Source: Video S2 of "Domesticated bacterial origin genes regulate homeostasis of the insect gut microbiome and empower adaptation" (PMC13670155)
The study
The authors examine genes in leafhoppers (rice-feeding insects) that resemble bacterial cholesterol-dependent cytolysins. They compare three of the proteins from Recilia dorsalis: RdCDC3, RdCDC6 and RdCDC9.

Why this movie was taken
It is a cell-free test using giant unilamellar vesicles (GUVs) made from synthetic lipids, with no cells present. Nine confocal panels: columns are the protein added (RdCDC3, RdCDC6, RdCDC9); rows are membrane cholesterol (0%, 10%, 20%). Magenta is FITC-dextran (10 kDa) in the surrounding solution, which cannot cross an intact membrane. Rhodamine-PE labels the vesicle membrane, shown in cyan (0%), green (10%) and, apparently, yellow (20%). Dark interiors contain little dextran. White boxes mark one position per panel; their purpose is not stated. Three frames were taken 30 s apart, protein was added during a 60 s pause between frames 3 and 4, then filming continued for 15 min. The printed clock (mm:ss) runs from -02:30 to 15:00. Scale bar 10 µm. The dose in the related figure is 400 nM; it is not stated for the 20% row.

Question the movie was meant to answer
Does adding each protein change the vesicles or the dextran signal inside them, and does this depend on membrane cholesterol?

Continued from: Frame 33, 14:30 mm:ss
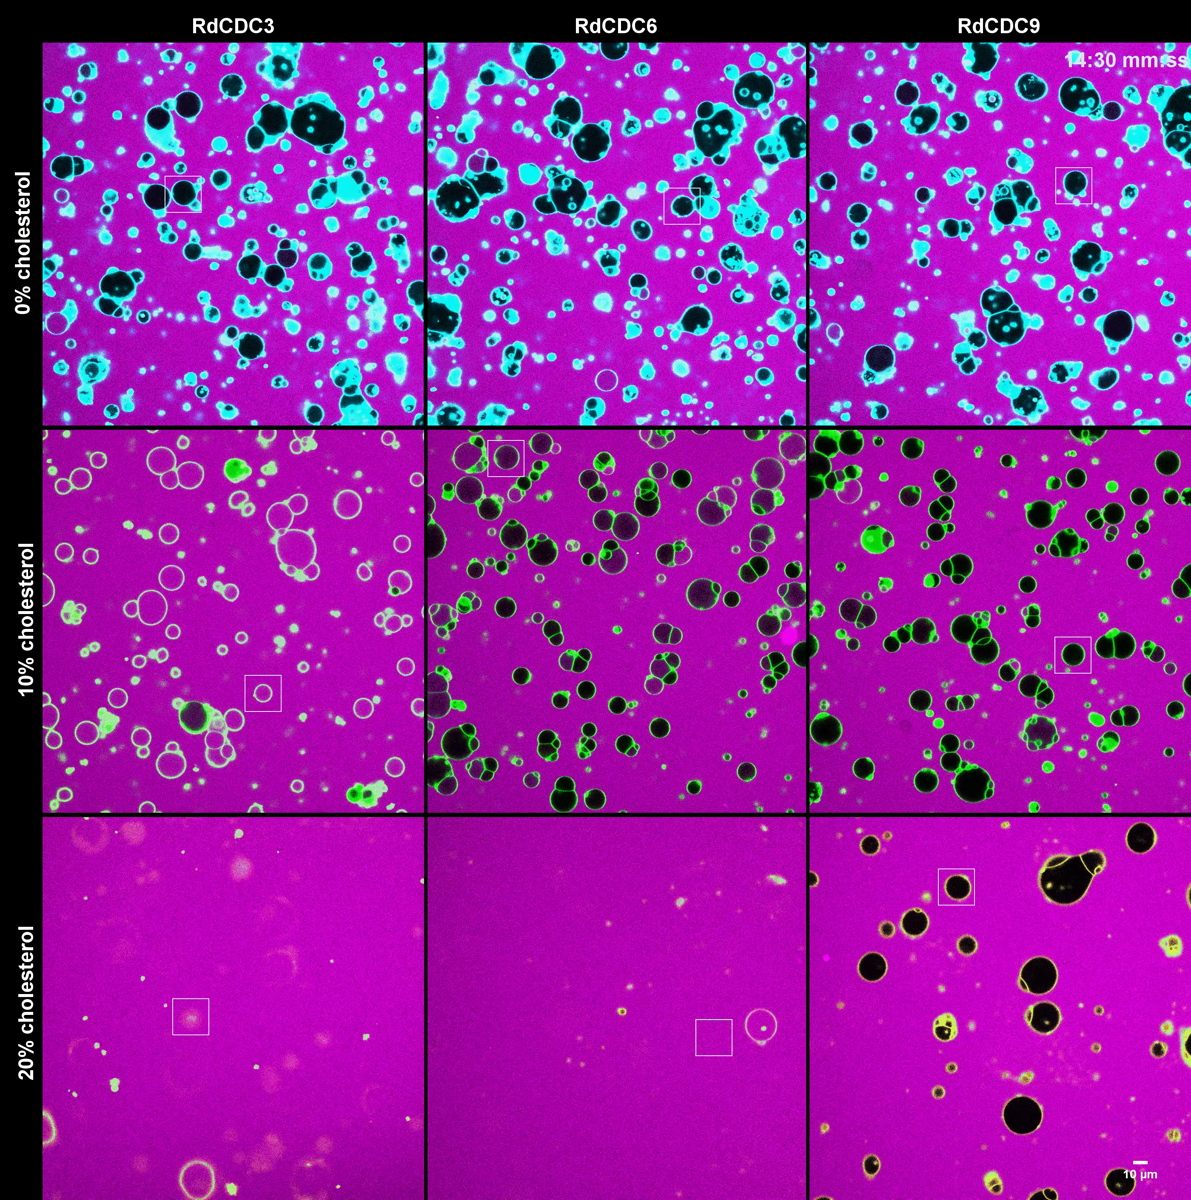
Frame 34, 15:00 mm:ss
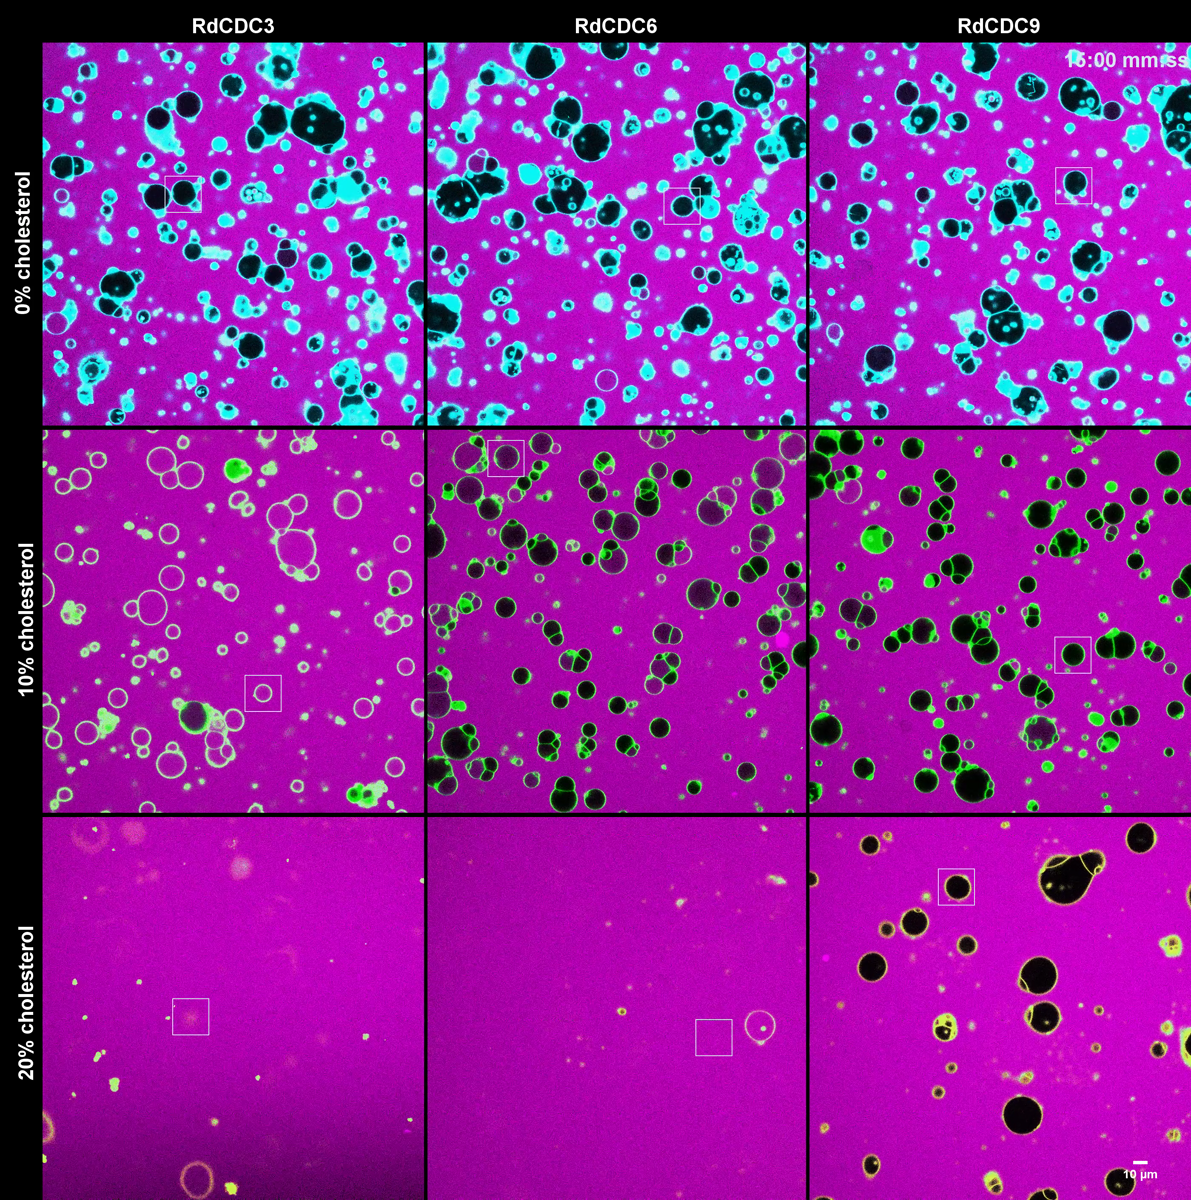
RdCDC3 and RdCDC6 have largely completed their visible work, and little changes in these last 30 s. RdCDC3's shielded 10% cholesterol vesicle is only about 40% filled behind its persistent wall, consistent with restricted leakage through extra bilayers. At 20%, faint RdCDC3 ghosts, mobile lipid clumps and blurred discs remain where vesicles sat, and one large ring survives; the discs suggest some small filled vesicles left the focal plane rather than dissolving. Dextran dims smoothly across both that ring and the surrounding solution, so the shading is optical rather than renewed exclusion. RdCDC6's last large 20% ring stays filled and narrows by another 6% or so.

With RdCDC6 at 10%, nearly half the lumens, including the boxed one, hold intermediate dextran, and very few approach the outside level. RdCDC6 thus works weakly there, whereas RdCDC3 perforates nearly everything. RdCDC9 lumens stay largely dark, and so do 0% lumens, apart from a few isolated vesicles that filled behind intact rims. Cholesterol therefore strongly promotes permeabilisation but does not suffice for it: RdCDC9 may need another lipid, partner or condition, or this preparation may be inactive.

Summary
Each vesicle is a lipid bilayer that keeps 10 kDa dextran out, and nearly all clear lumens were sealed before protein (-02:30 to -01:30), although one 0% vesicle had begun to leak on its own. RdCDC3 acted fastest. By 00:00 it had reduced most large 20% cholesterol vesicles to faint rhodamine-PE ghosts and was leaking into the rest. By 00:30 those had filled and the 10% population was leaking together, with nearly all equilibrated by 01:30. Most 10% rings stayed intact, which fits pores in surviving bilayers.

RdCDC6 was slower. It ruptured some 20% vesicles early and filled most others between about 01:30 and 08:00; these then shrank, broke or vanished until one large ring remained. At 10% it filled slowly throughout: by 15:00 nearly half the lumens held more than a fifth of the outside dextran, but very few were full. RdCDC9 caused no population-wide change. Most 0% vesicles stayed dark with all three proteins; a few isolated ones filled in place.

Bacterial relatives assemble oligomeric pores; similar assembly here is likely but unseen. Listeriolysin O spares cholesterol-free membrane, erodes 10% membrane mainly from its edges, and at 20% also forms pores and destroys membrane on a large scale (PMC4841516), so continued destabilisation after filling is plausible, although floating out of focus probably explains some disappearances.

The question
The movie answers the question clearly for RdCDC3 and RdCDC6, and only partly overall. Both let dextran in and damage vesicles, and both depend strongly on cholesterol over 15 minutes: compare -02:30 with 00:30 for RdCDC3, and with 06:30 and 15:00 for RdCDC6. RdCDC3 works at 10% and 20%; RdCDC6 works strongly at 20% and weakly at 10%. RdCDC9 shows no clear effect at any level, so cholesterol alone is not sufficient for every member.

The 20% dose is unstated, 0% vesicles look different from the start, and there is no buffer-only panel and no RdCDC9 activity check. The few 0% vesicles that fill cannot be credited to protein, because one started before it was added. Each condition is one field, although two companion movies of the same study also show RdCDC3 filling nearly all vesicles and RdCDC9 leaving most dark. Finer dose dependence, and whether RdCDC9 is truly inactive, remain open.

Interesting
1. Perforated 20% vesicles shrink after they fill, and RdCDC6's large chamber breaks abruptly at 12:00, leaving lipid patches in place. The proteins may strip or reorganise lipid as well as form pores. Fairly sure of rupture, less of the shrinkage: RdCDC3's small 20% vesicles end as blurred discs, and a 0% vesicle that leaked before protein also shrank, so rising is a strong alternative. Test: tether vesicles, take z-stacks, measure total rhodamine-PE, and wash out free protein after filling.

2. Inner and walled-off compartments breach late: RdCDC6's inner vesicle starts filling near 09:00, after its shell vanishes by 06:30, and RdCDC3's thick-walled chamber starts near 11:00 and is still only about 40% full at 15:00. Protein probably crosses membranes one at a time. Fairly sure of the delay, less of the cause. Test: image fluorescently tagged protein in nested vesicles.

3. With RdCDC6 at 10%, vesicles such as the boxed one climb slowly to about 40% of outside dextran while neighbours stay dark, with little relation to size. Pores may be few, small, or short-lived, or vesicle cholesterol may vary. Fairly sure of the slow filling, low confidence in the cause. Test: use graded dextran sizes, add a second dye late, and measure cholesterol per vesicle with a probe.

